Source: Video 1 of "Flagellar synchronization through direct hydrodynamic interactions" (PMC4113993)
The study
The authors isolate single somatic cells from adult colonies of the alga Volvox carteri f. nagariensis (strain EVE), hold two of them with separate glass micropipettes so that the cells do not touch, and film the beating flagella as spacing and orientation are varied. Each cell has two flagella that beat together and are treated as one "flagellum". The beating planes are aligned with the focal plane.

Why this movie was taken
It shows one pair of cells, whose beat frequencies differ when each is isolated, at four spacings. Columns A to D: d = 14.2, 20.4, 28.2 and 37.8 µm. Top row: raw bright-field video. Bottom row: the same video processed by subtracting a 30-frame running average and median filtering, so that moving parts stand out. No fluorescent marker. Recorded at 1000 frames per second; 1000-frame segments replayed at 25 per second (40 times slowed). This file appears to repeat or skip frames, so the exact interval is unsure. No clock or scale bar.

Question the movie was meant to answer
How does the relative timing of the two flagella's beats compare between the four spacings?

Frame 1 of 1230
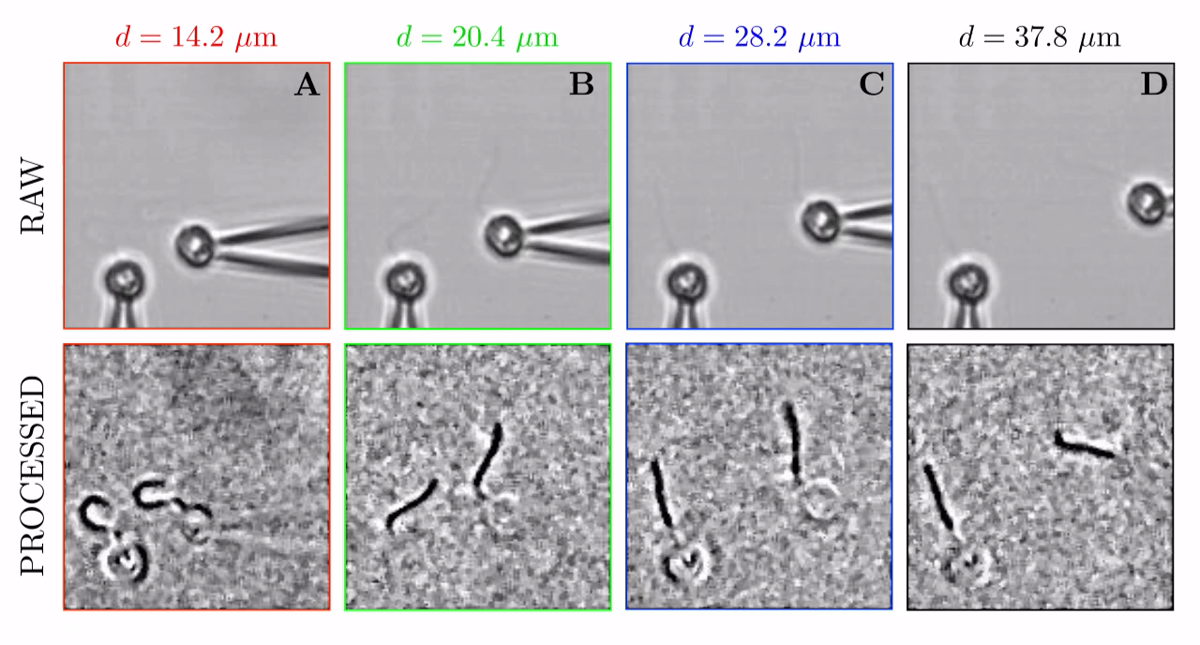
Two Volvox somatic cells, each held by its own pipette, are beating at every spacing, and because the cells never touch, the surrounding water is the most plausible route by which one could influence the other. Each cell's paired flagella act as one oscillator. As known from other work, dynein motors slide the microtubule doublets of the axoneme, and the axoneme's structure turns that sliding into travelling bends, giving an extended power stroke and a curled recovery stroke drawn closer to the cell. At this scale viscosity dominates, so each stroke drags fluid past its neighbour and could speed or delay that neighbour's cycle. In an intact colony, such coupling could help coordinate thousands of flagella that have no central pacemaker. Here the two cells have different intrinsic frequencies, so the test is whether coupling, expected to weaken with distance, can overcome that mismatch.

At 14.2 µm both flagella are folded into hooks, consistent with recovery. At 20.4 µm both are extended but differ in tilt and curvature, while at 28.2 µm both are nearly straight. At 37.8 µm one is straight and the other lies over with a bent tip, suggesting different phases. One instant cannot distinguish locking from chance alignment; that requires following the phase difference over many beats.

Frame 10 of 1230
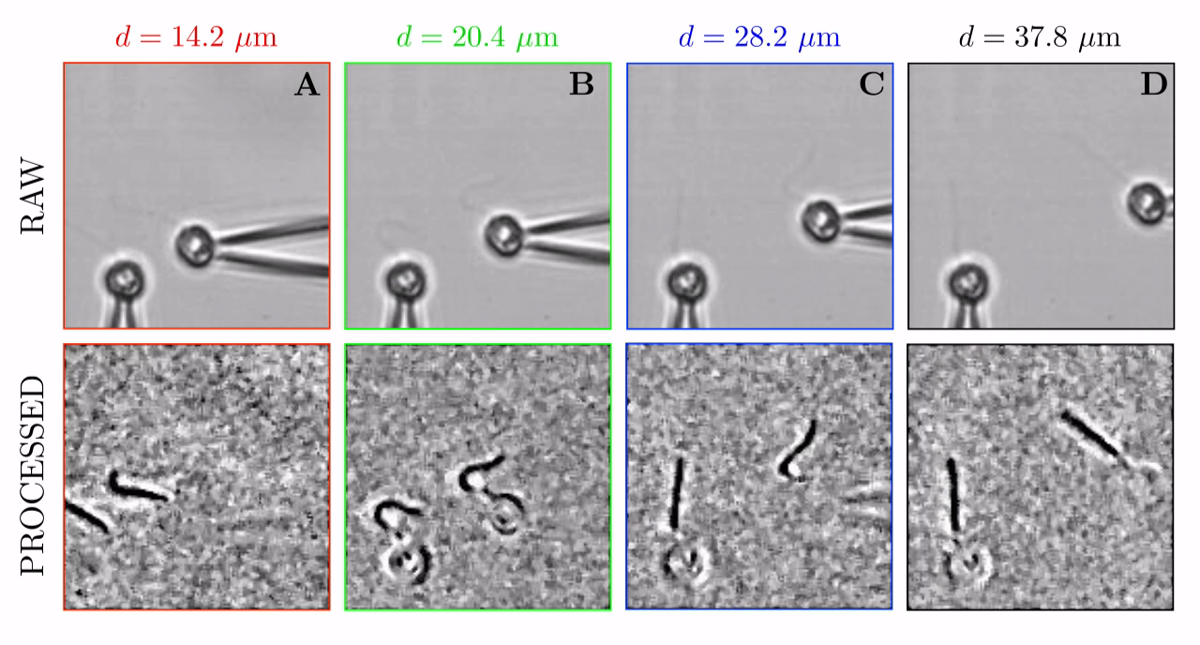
All eight flagella advance through a fraction of a beat, and the direction of the cycle is now clear. At 14.2 µm both cells' hooks open into low, extended flagella, so both are leaving recovery and preparing to sweep. The right flagellum still carries its tip bend; the left one's tip has left the field, so its straighter look is no proof of a lead. By overall shape the two are within about a tenth of a beat. At 20.4 µm both pass from the late power stroke into recovery nearly together: a strong bend forms near the base and moves outward, probably as dynein activity shifts between sides of the axoneme.

The wider pairs are more offset, and not in the same order. At 28.2 µm the right cell is about 0.3 of a beat ahead, already bending basally to start recovery while its neighbour still sweeps through upright. At 37.8 µm the left is in mid power stroke while the right, its tip bend gone, is only beginning to sweep, a left lead of about a tenth of a beat.

Closer cells are therefore nearer in phase here, as hydrodynamic coupling would predict, but less than one beat cannot show that the offsets persist.

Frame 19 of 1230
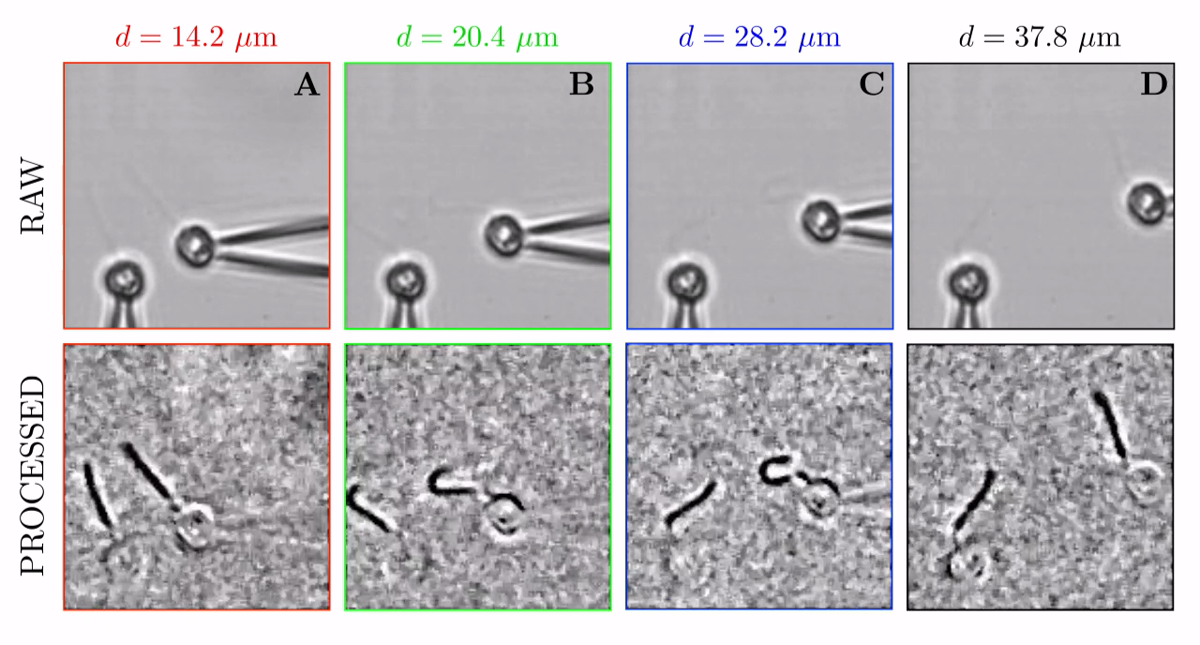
Both cells of the 14.2 µm pair have entered the power stroke: their flagella, now nearly straight, swing up from the base in the same direction. The left flagellum stands more upright, but its cell is probably mounted at a different angle; judged by bend shape, the right cell is if anything about a tenth of a beat ahead. A stiff, extended flagellum moving broadside pushes far more fluid than a curled one drawn along the cell, so this is probably when each exerts its strongest pull on the other.

At 20.4 µm both cells carry their bends toward the tip through recovery, almost level with each other; the left flagellum's unrolling tip is lost at the edge of the field, which makes it look straighter than it is.

At 28.2 µm the cells do opposite work: the left finishes its power stroke past upright while the right, more than a quarter of a beat ahead, is already curled in recovery. At 37.8 µm both are in the power stroke, the left ahead by about a tenth of a beat. The 28.2 µm pair is thus furthest out of step, so offset does not simply grow with distance. These offsets have held for only part of a beat, which cannot yet demonstrate locking.

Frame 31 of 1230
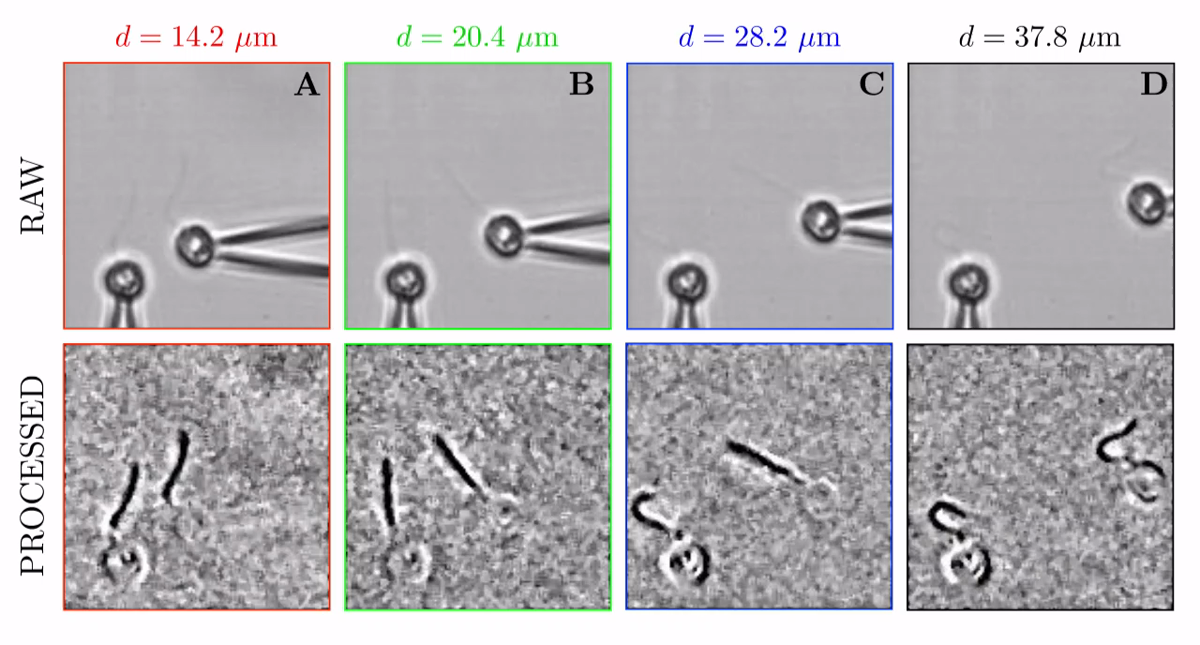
Each flagellum has moved into a new part of its cycle, and the pairs have largely kept their relative order. At 14.2 µm both cells complete most of a power stroke, passing upright almost together. The right flagellum is already curving at its base, the start of recovery, while the left is more tilted but straighter, so the right cell is ahead by roughly a tenth of a beat. Tilt alone would suggest the opposite, because the cells are held at different orientations.

At 20.4 µm both flagella finish unrolling and begin the power stroke, essentially level. At 28.2 µm the cells exchange roles: the left curls into recovery while the right straightens to start its sweep, so their strokes remain strongly offset, with the right still about a fifth of a beat ahead. At 37.8 µm both enter recovery, the left's bend forming first.

Dynein activity probably switches sides around these reversals, when flow from a neighbour might advance or delay the next stroke. With at most about one beat seen, persistent offsets could reflect either locking or slow drift.

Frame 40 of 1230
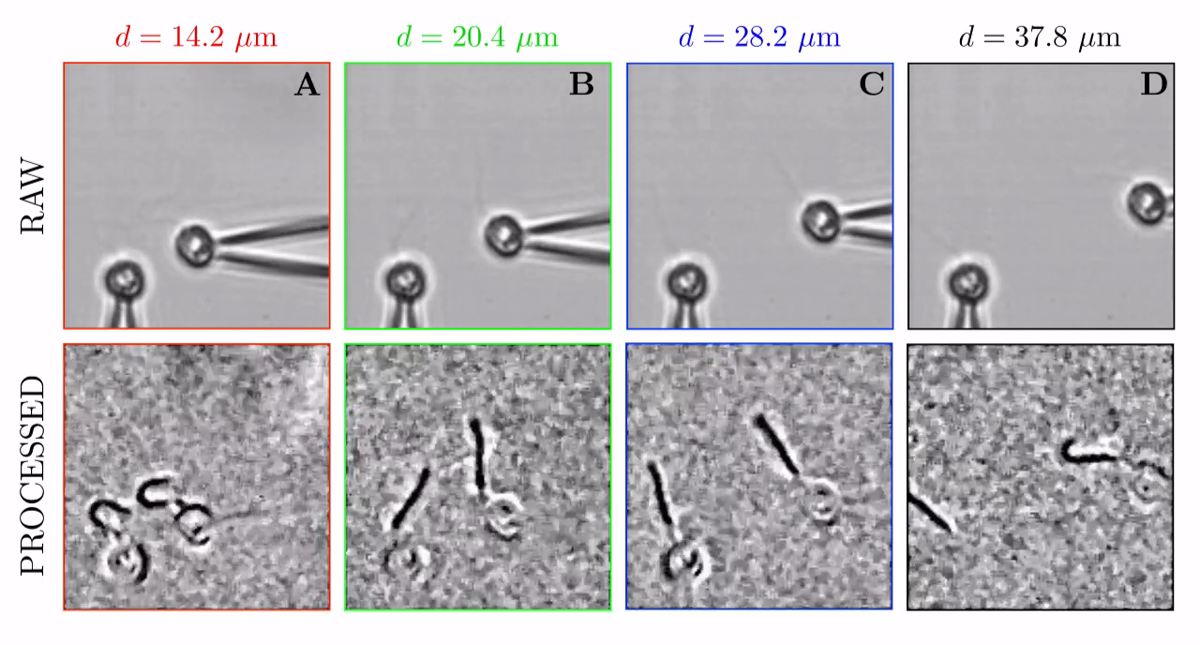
The 14.2 µm pair has gone round roughly one full beat together. Both flagella finish the power stroke, form a basal bend, carry it outward and curl into recovery hooks almost simultaneously, much as they began. This is the first sign that near-synchrony survives a whole cycle. As the bends form, the left flagellum's outer part reaches the base of its neighbour's flagellum in projection, so flow coupling should be especially strong here, although brief flagellar contact cannot be excluded.

At 20.4 µm both flagella stay extended and sweep through the power stroke together. At 37.8 µm both flagella uncurl from recovery; the left looks straighter only because its tip has left the field, and its earlier small lead has shrunk to almost nothing.

At 28.2 µm the left uncurls quickly and is now in its sweep alongside its neighbour. The strong offset has therefore halved, from a right-cell lead of more than a quarter of a beat to about an eighth, perhaps because the left cell beats faster and is gaining phase. Several more beats are needed to separate drift from fluctuation.

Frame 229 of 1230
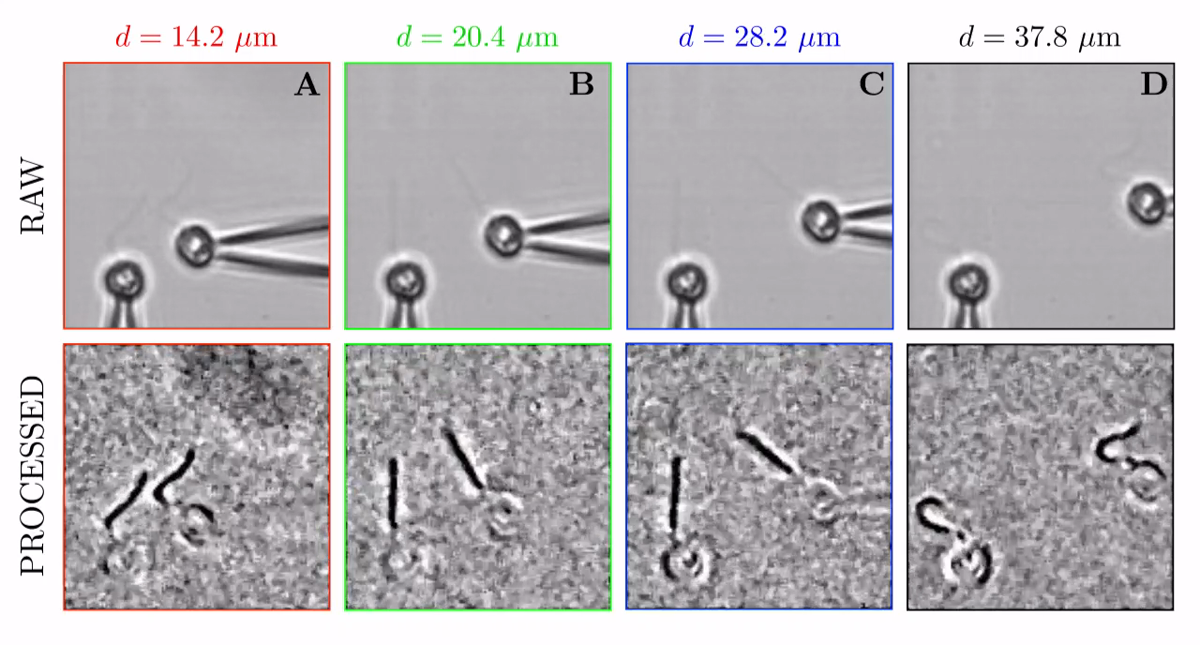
The cells at 14.2 and 20.4 µm still beat nearly together about five beats later, which fits hydrodynamic coupling that holds their phases against the frequency mismatch. In the close pairs each beat lasts about 39 frames, or about 31 Hz if the file spans 1000 recorded frames. At 14.2 µm the right cell again forms its basal bend first while the left is still straight, and it unrolls first too, a steady lead of about a tenth of a beat. At 20.4 µm the cells stay within a tenth of a beat, the right marginally ahead if either is.

At 28.2 µm the order has reversed: the right cell bent first in the opening beat, whereas the left now enters recovery first and passes upright while its neighbour is still rising. The left has gained steadily, from about an eighth of a beat behind to about an eighth ahead, so the pair drifted through synchrony without an abrupt slip. At 37.8 µm the left still leads by about an eighth of a beat, much as at the start, after dipping close to synchrony in between; a few beats cannot separate weak locking from slow drift.

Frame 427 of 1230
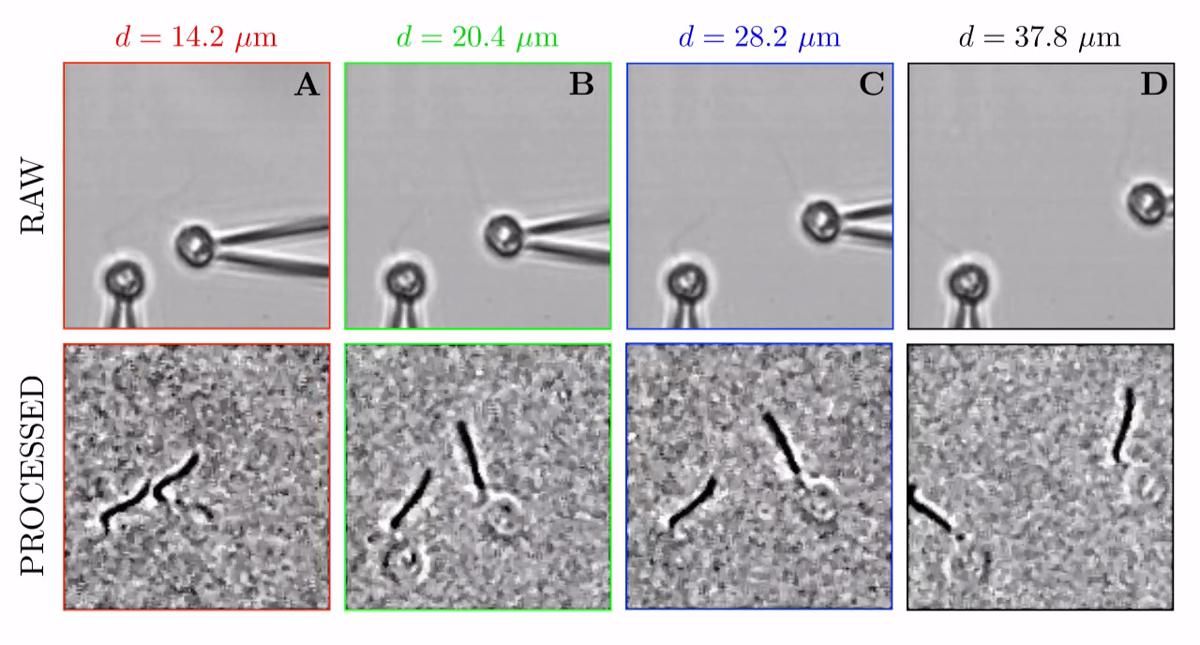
From 20.4 µm outward the left cell now leads by more at each wider spacing, the pattern expected if it is intrinsically faster and hydrodynamic coupling weakens with distance. I judge this from bend shape, which depends less on mounting angle than tilt does. At 14.2 µm both flagella form basal bends, curl and straighten almost together, with the right cell still a tenth of a beat ahead. At 20.4 µm the order has changed: the left cell, level or slightly behind about five beats ago, is now nearly a tenth of a beat ahead. At 28.2 µm the left leads by about a fifth, only a little more than before. Flow may be holding this mismatched pair with a lag, since the left cell had been gaining faster in the opening beats.

At 37.8 µm the lead has grown from about an eighth to more than a third of a beat: the left flagellum is already unrolling from recovery while the right is still finishing its power stroke. Most of this gain came in the last two beats. This favours drift, probably because coupling is too weak to hold the phase, although a slowly fluctuating lock remains possible.

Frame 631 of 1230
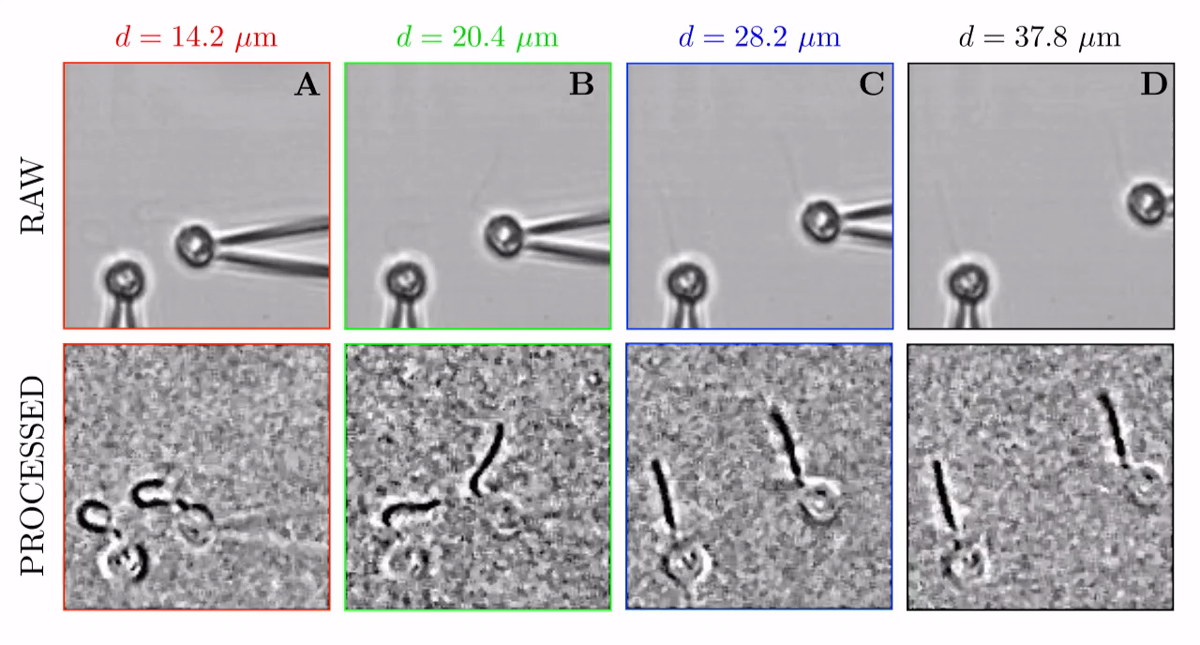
The flow coupling seems to hold the cells in step at the two closest spacings but lets them slip at the two widest. About five beats on, the 14.2 µm pair still sweeps, bends and curls almost together. At 20.4 µm the left cell's lead has wandered between zero and about an eighth of a beat without growing, as expected if coupling holds the pair near synchrony while beat noise jostles it.

At 28.2 µm the order has reversed: the right cell forms its basal bend and curls while the left is still finishing its power stroke, so it now appears to lead by about a fifth of a beat. The left cell has in fact gained more than half a beat since frame 427, running smoothly through opposite strokes, so the lag that seemed to hold this pair was temporary. At 37.8 µm the right cell also appears to lead, by about a quarter, after the left paused near half a beat ahead and then gained again.

Both wide pairs thus slip the same way, forward for the left cell, which fits a faster intrinsic beat; no backward slip interrupts the gain.

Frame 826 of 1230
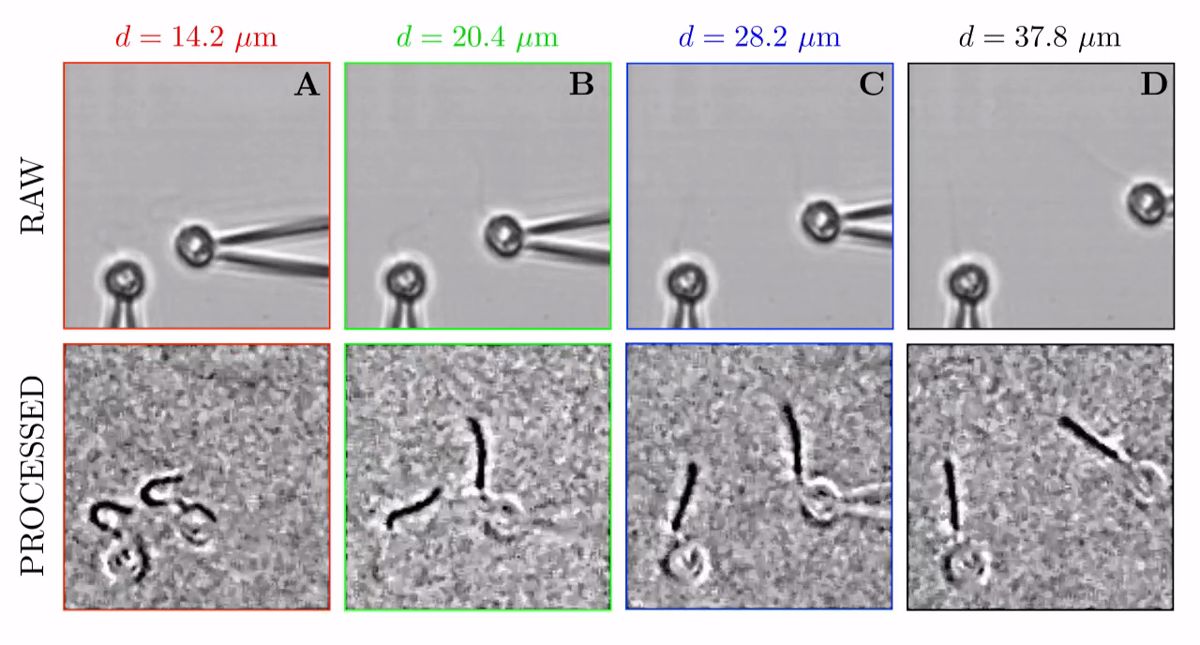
The left cell has lapped its neighbour at 37.8 µm and nearly done so at 28.2 µm, while the two closer pairs remain in step, so flow coupling seems to overcome the frequency mismatch only at short range. At 14.2 µm both flagella still unroll, sweep and curl together. At 20.4 µm the left cell's lead swells to about a sixth of a beat and falls back to about a tenth: the pair is pulled back instead of slipping.

At 28.2 µm the right cell's apparent lead has almost gone: both curl and straighten nearly together. The left gained only about an eighth of a beat here in five beats, far less than in the preceding beats. At 37.8 µm the left leads again, by roughly an eighth of a beat, having passed through synchrony. It has gained a full beat in about 15, a mismatch of several percent. The 28.2 µm pair lingers near synchrony and moved quickly through opposite strokes, as weak coupling that slows slips near a preferred phase would produce. Random fluctuations of the beat could also make the drift uneven.

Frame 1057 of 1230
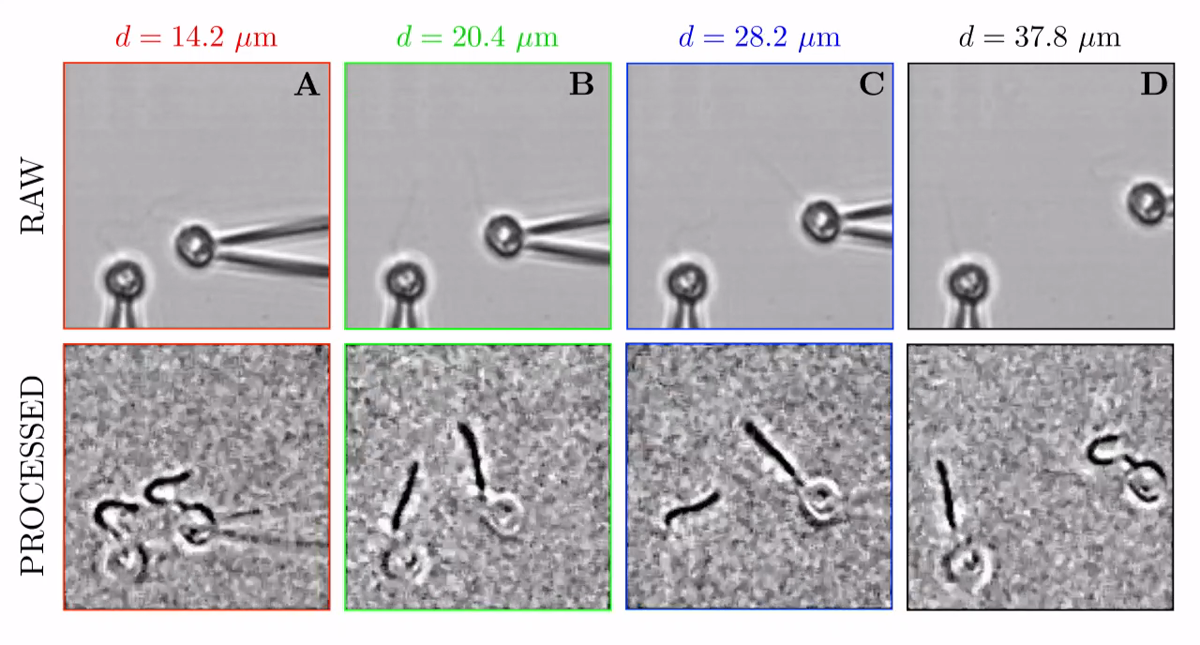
The faster left cell keeps gaining phase in both wide pairs, while flow coupling still seems to hold the two close pairs in step. About six beats on, at 14.2 µm both flagella unroll, sweep and curl nearly together, the right marginally ahead as its basal bend forms. At 20.4 µm the left cell's lead of about a tenth of a beat has dwindled to nothing. A lead that shrinks against the frequency mismatch suggests that coupling confines the phase to a range around synchrony, with noise moving it inside that range, so it is not one fixed lag.

At 28.2 µm the left cell is now more than a third of a beat ahead: it has curled, unrolled and reached upright by the time its neighbour is fully hooked. At 37.8 µm the lead has grown from about an eighth to about two-fifths, with the left entering recovery while the right is in mid power stroke. This gain fits the earlier several-percent drift, strengthening that reading over random slips. Progress was uneven in both wide pairs, with pauses of one or two beats or more, so weak coupling or beat noise may still modulate the drift.

